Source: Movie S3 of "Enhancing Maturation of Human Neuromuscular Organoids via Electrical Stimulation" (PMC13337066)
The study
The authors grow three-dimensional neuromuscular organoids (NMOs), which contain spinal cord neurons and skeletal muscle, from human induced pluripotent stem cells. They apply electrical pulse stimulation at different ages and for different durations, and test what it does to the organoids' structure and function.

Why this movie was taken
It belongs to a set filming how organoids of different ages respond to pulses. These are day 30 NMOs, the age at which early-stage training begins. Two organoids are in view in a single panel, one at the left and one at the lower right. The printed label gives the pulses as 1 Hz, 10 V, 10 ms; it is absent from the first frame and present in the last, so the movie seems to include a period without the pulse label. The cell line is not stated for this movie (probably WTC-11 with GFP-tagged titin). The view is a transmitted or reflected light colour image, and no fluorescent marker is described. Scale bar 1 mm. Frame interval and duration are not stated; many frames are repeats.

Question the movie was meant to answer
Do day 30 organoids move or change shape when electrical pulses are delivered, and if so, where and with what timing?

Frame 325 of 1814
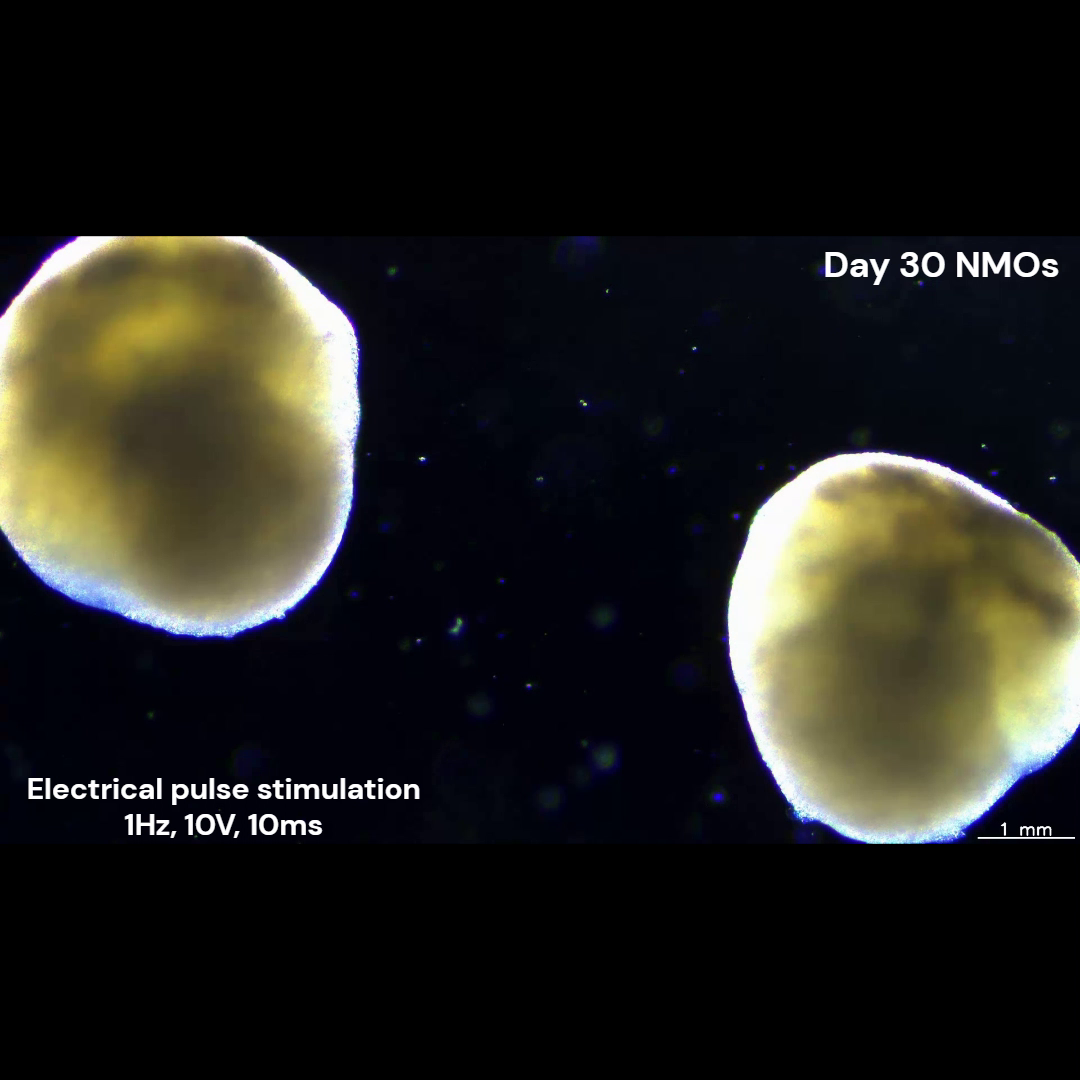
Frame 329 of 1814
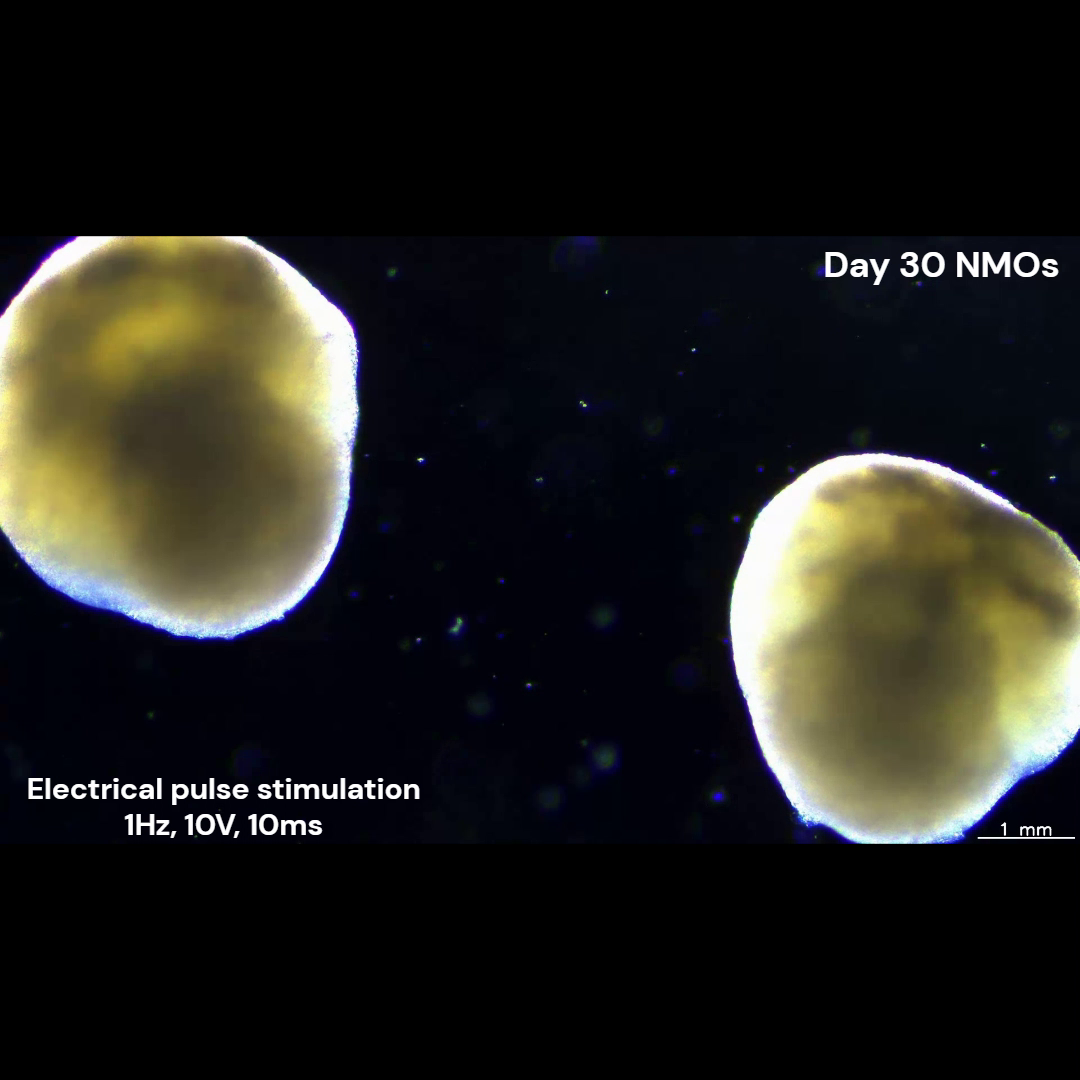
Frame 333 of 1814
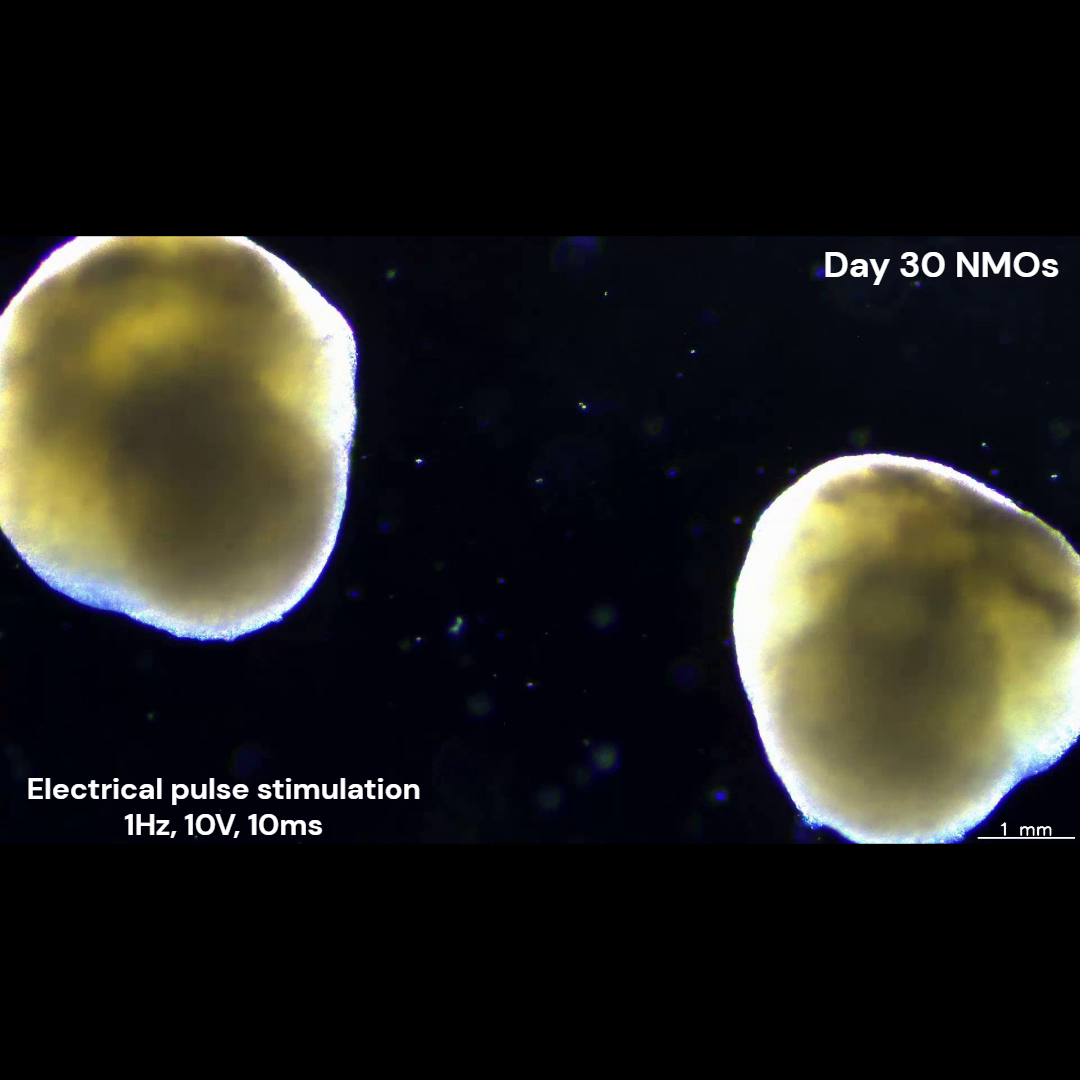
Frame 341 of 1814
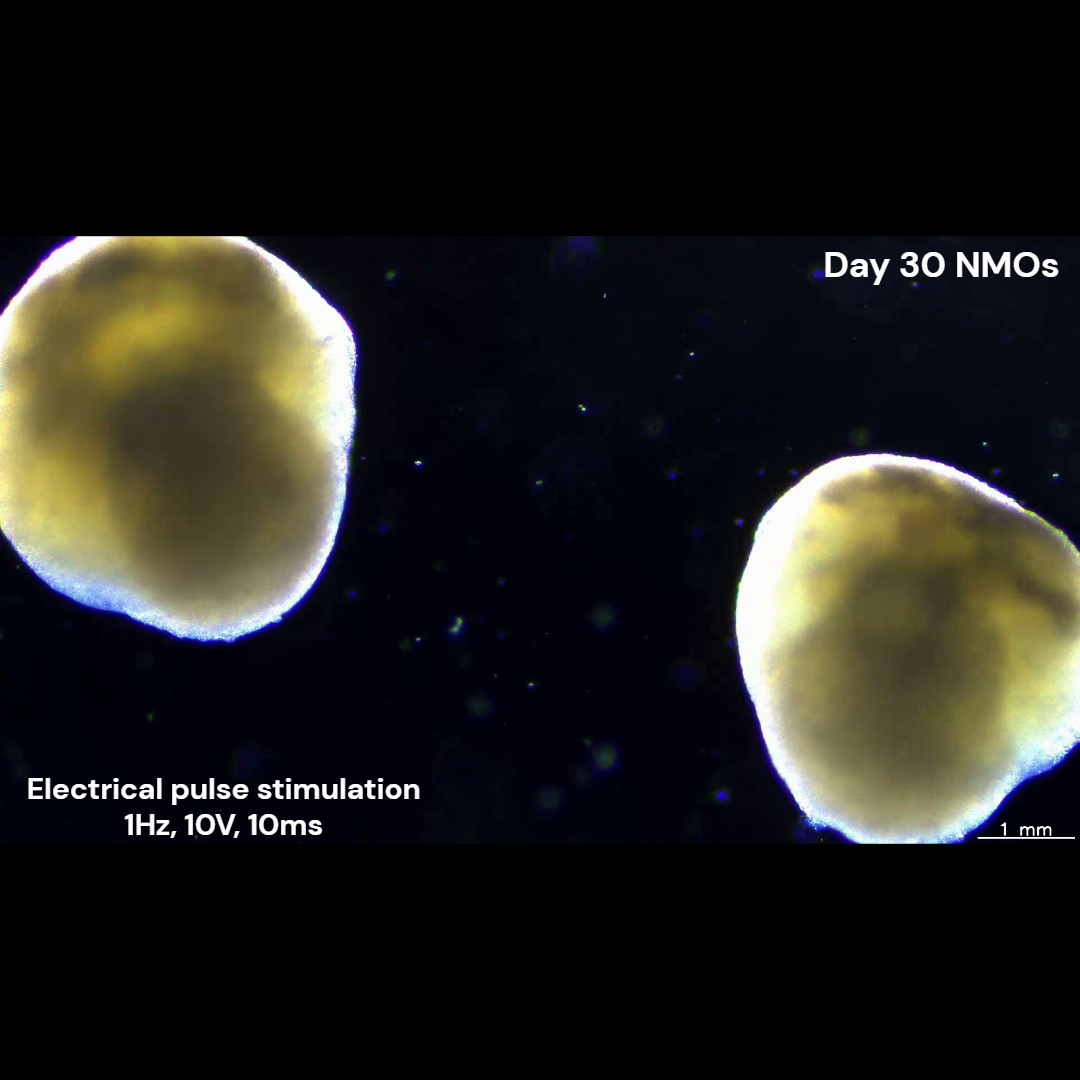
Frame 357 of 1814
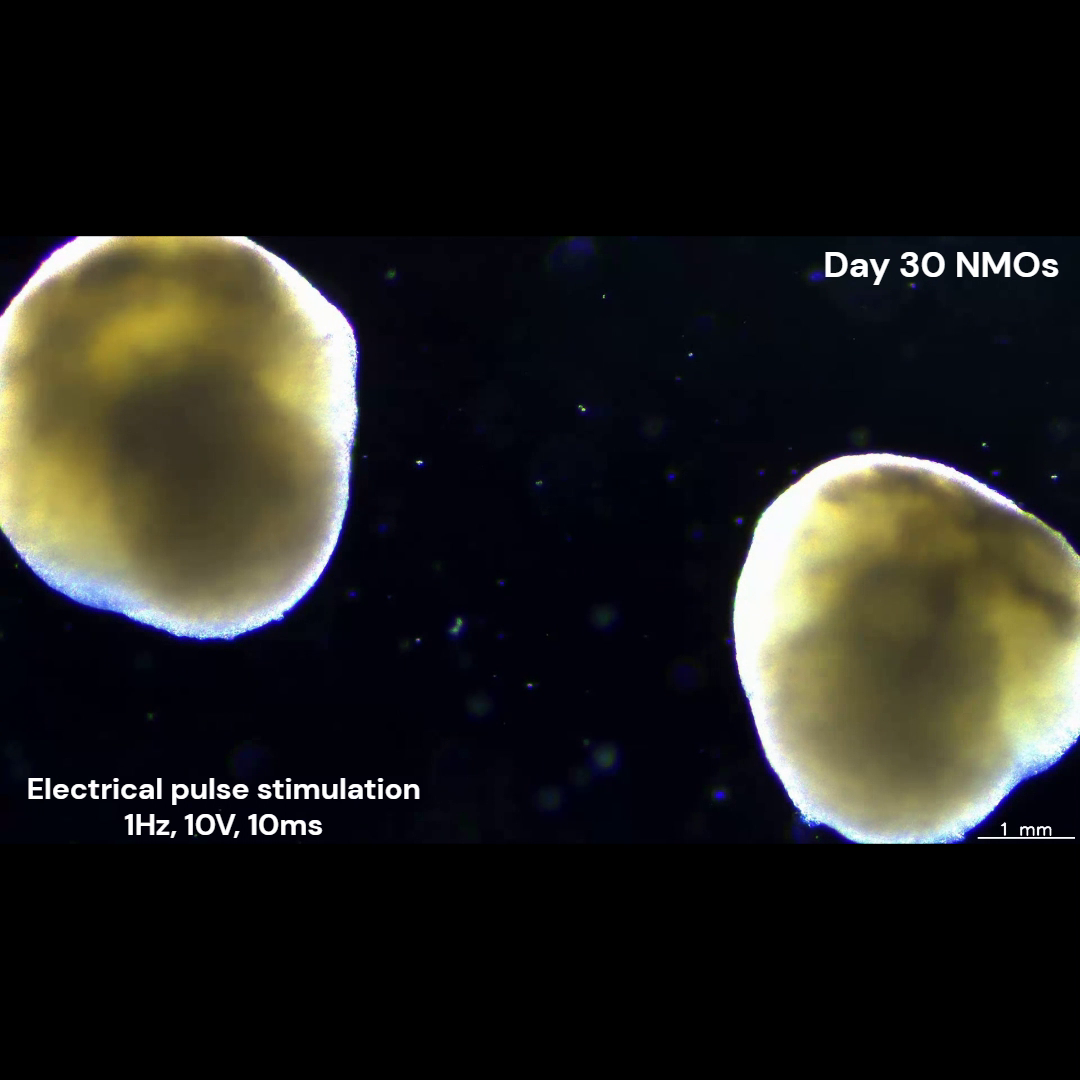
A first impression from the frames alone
Twitch shrinks about tenfold within the first pulses, then settles at a small stable size. The full-frame-rate notes record first movements of about 70 µm at the inner flank. Swings then fall to about 30 µm, 15 µm, 10 µm and finally a steady 5–7 µm, which holds for most of the movie. The contact sheets confirm the early shape change but are too coarse to resolve the late twitches. Tissue that simply fatigued would be expected to keep fading. A fast fall to a plateau instead suggests two populations, most fibres dropping out and a few following every pulse, or one population reaching a lower balance of calcium release and re-uptake. Established knowledge is that immature myotubes have small calcium stores and slow re-uptake. Which explanation applies here is inference. It matters for training because the effective mechanical dose at day 30 may come mostly from the first few pulses.

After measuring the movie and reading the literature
Young muscle organoids' paced twitches shrink within seconds
In one movie of two day 30 nerve-muscle organoids paced once a second, both contract strongly, fail to relax fully, and twitch far less after about five pulses; one keeps a small twitch while the other almost stops, and the cause is untested.

The tests that would name a cause (logged current, calcium imaging, rests, a myosin-blocked control) cannot be run on these movies, and no figure of the paper could be opened. What follows is therefore a description, with a preferred but unproven explanation.

Day 30 is when nerve-muscle contacts begin to form, before spontaneous contraction (paper text). Edges tracked below pixel size move under 1 µm per pulse interval on the left flank before the label. At frame 329 both organoids change shape: facing sides move inward and the left lower pole bulges. Debris low in the field stays nearly still.

The first reader's sizes hold: 70, 34, 29, 23, then 11-18 µm, ending near 5 µm. Yet most of the first 70 µm is not undone: 28 µm relaxes, and the tissue stays 42-48 µm displaced for several pulses. The twitch itself falls about five- to eightfold. The right organoid falls about twentyfold, to a residual of 1-2 µm still locked to the pulses.

Is there a stable level? It depends on location. The averaged left edge fades by 2.25% per pulse and is better fitted without a floor. The reader's own flank edge hovers, and the lower pole dips and partly recovers. Across movies, late slopes differ from zero in 4 of 9 organoids and not in 5.

Twitch size falls below half in 7 of 10 organoids in six movies. It does not in one S5, one S7 and the S26 organoid. The two day 30 organoids have the lowest ratios, but they share one dish.

The best reading (50%) is depression of excitation-contraction coupling in slowly relaxing muscle. A change in stimulus is a serious rival (30%): both day 30 organoids drop at pulse 5, and so do S6 and one S7 organoid. Rapid recovery in that S7 organoid, its mildly affected neighbour, and no such step in S4 or S5 argue against it. Two fibre populations remain possible, since some traces fit a plateau; outlines cannot count fibres. Displacement is also not force.

The dose claim fails within the minute filmed: the first four pulses give about a third of the summed movement.

The text I read does not report this decline; it states full relaxation at 0.5 Hz, day 65, and uses only the first peak at day 60. Fig. S21c is unchecked. The nearest paper opened, PMC11464147, shows slower fatigue in engineered human muscle. What remains new is a modest description in two organoids.

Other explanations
(a) Change in delivered field (electrode polarisation or pulse output): 30%, raised on recheck. For: both day 30 organoids drop at pulse 5, and the same pulse roughly halves the twitch in S6 (5.7 to 2.4 µm) and in one S7 organoid (28 to 11 µm). Against: that S7 organoid is back at 26 µm by pulse 7, its neighbour falls only from 21 to 17.5 µm, S4 and S5 show no such step, and neighbours under one stimulus end differently. Current was not logged.
(b) Two fibre populations, most dropping out and a few following: 12% as main cause. For: exponential plus plateau is the best of four fits in both S5 organoids and marginally in the right day 30 organoid; late slope does not differ from zero in 5 of 9 organoids fitted. Against: late fading is significant in the other 4 of 9, including the left day 30 organoid. Outlines cannot count fibres, so neither result decides it.
(c) Nerve-muscle synaptic depression: 5%. The paper reports that curare does not abolish responses at day 60; untested at day 30.
(d) Drift, measurement or codec artefact: under 3% for the early fall; it could distort sizes below 5 µm.

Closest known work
PMC11464147 (passages opened; nearest): engineered human muscle, 1 Hz twitches for 6 s, and fatigue as about 50% force loss over 10 min of repeated submaximal tetani at day 7. Same: immature human muscle weakens under stimulation. Differs: slower, tetanic, force measured. Left as new: only a descriptive fall within seconds at 1 Hz, with incomplete relaxation, in two day 30 organoids.
PMC3534077 (passages opened): C2C12 myotubes at 1 Hz keep their activity for 3 h, a contrast, though sampled in 5 s windows hourly.
PMC13337066 (source, opened): same organoids; decline not described in passages read.
PMC4337710 (abstract only): human myobundles twitch and tetanus; train dynamics not checked.

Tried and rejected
- First pulse grid (31.27 frames) skipped beats and gave false zeros; replaced by 29.39 frames.
- Interior patch registration failed on a software argument; unused.
- Curare movie S11 was on disk, but the field shifts and there is no clean onset; it neither supports nor refutes.
- My earlier statement that the pulse-5 step is absent elsewhere was wrong: S6 and one S7 organoid show a drop there.
- My earlier statement that there is no plateau was too wide: it holds for the averaged left edge, not for the single flank edge, and 5 of 9 organoids have late slopes not different from zero.
- Dose claim: the first four rises sum to about 156 of about 454 µm over 50 pulses (my sum), about a third of one minute; session-long movement was not filmed.
- Age trend: one or two organoids per age; no claim.

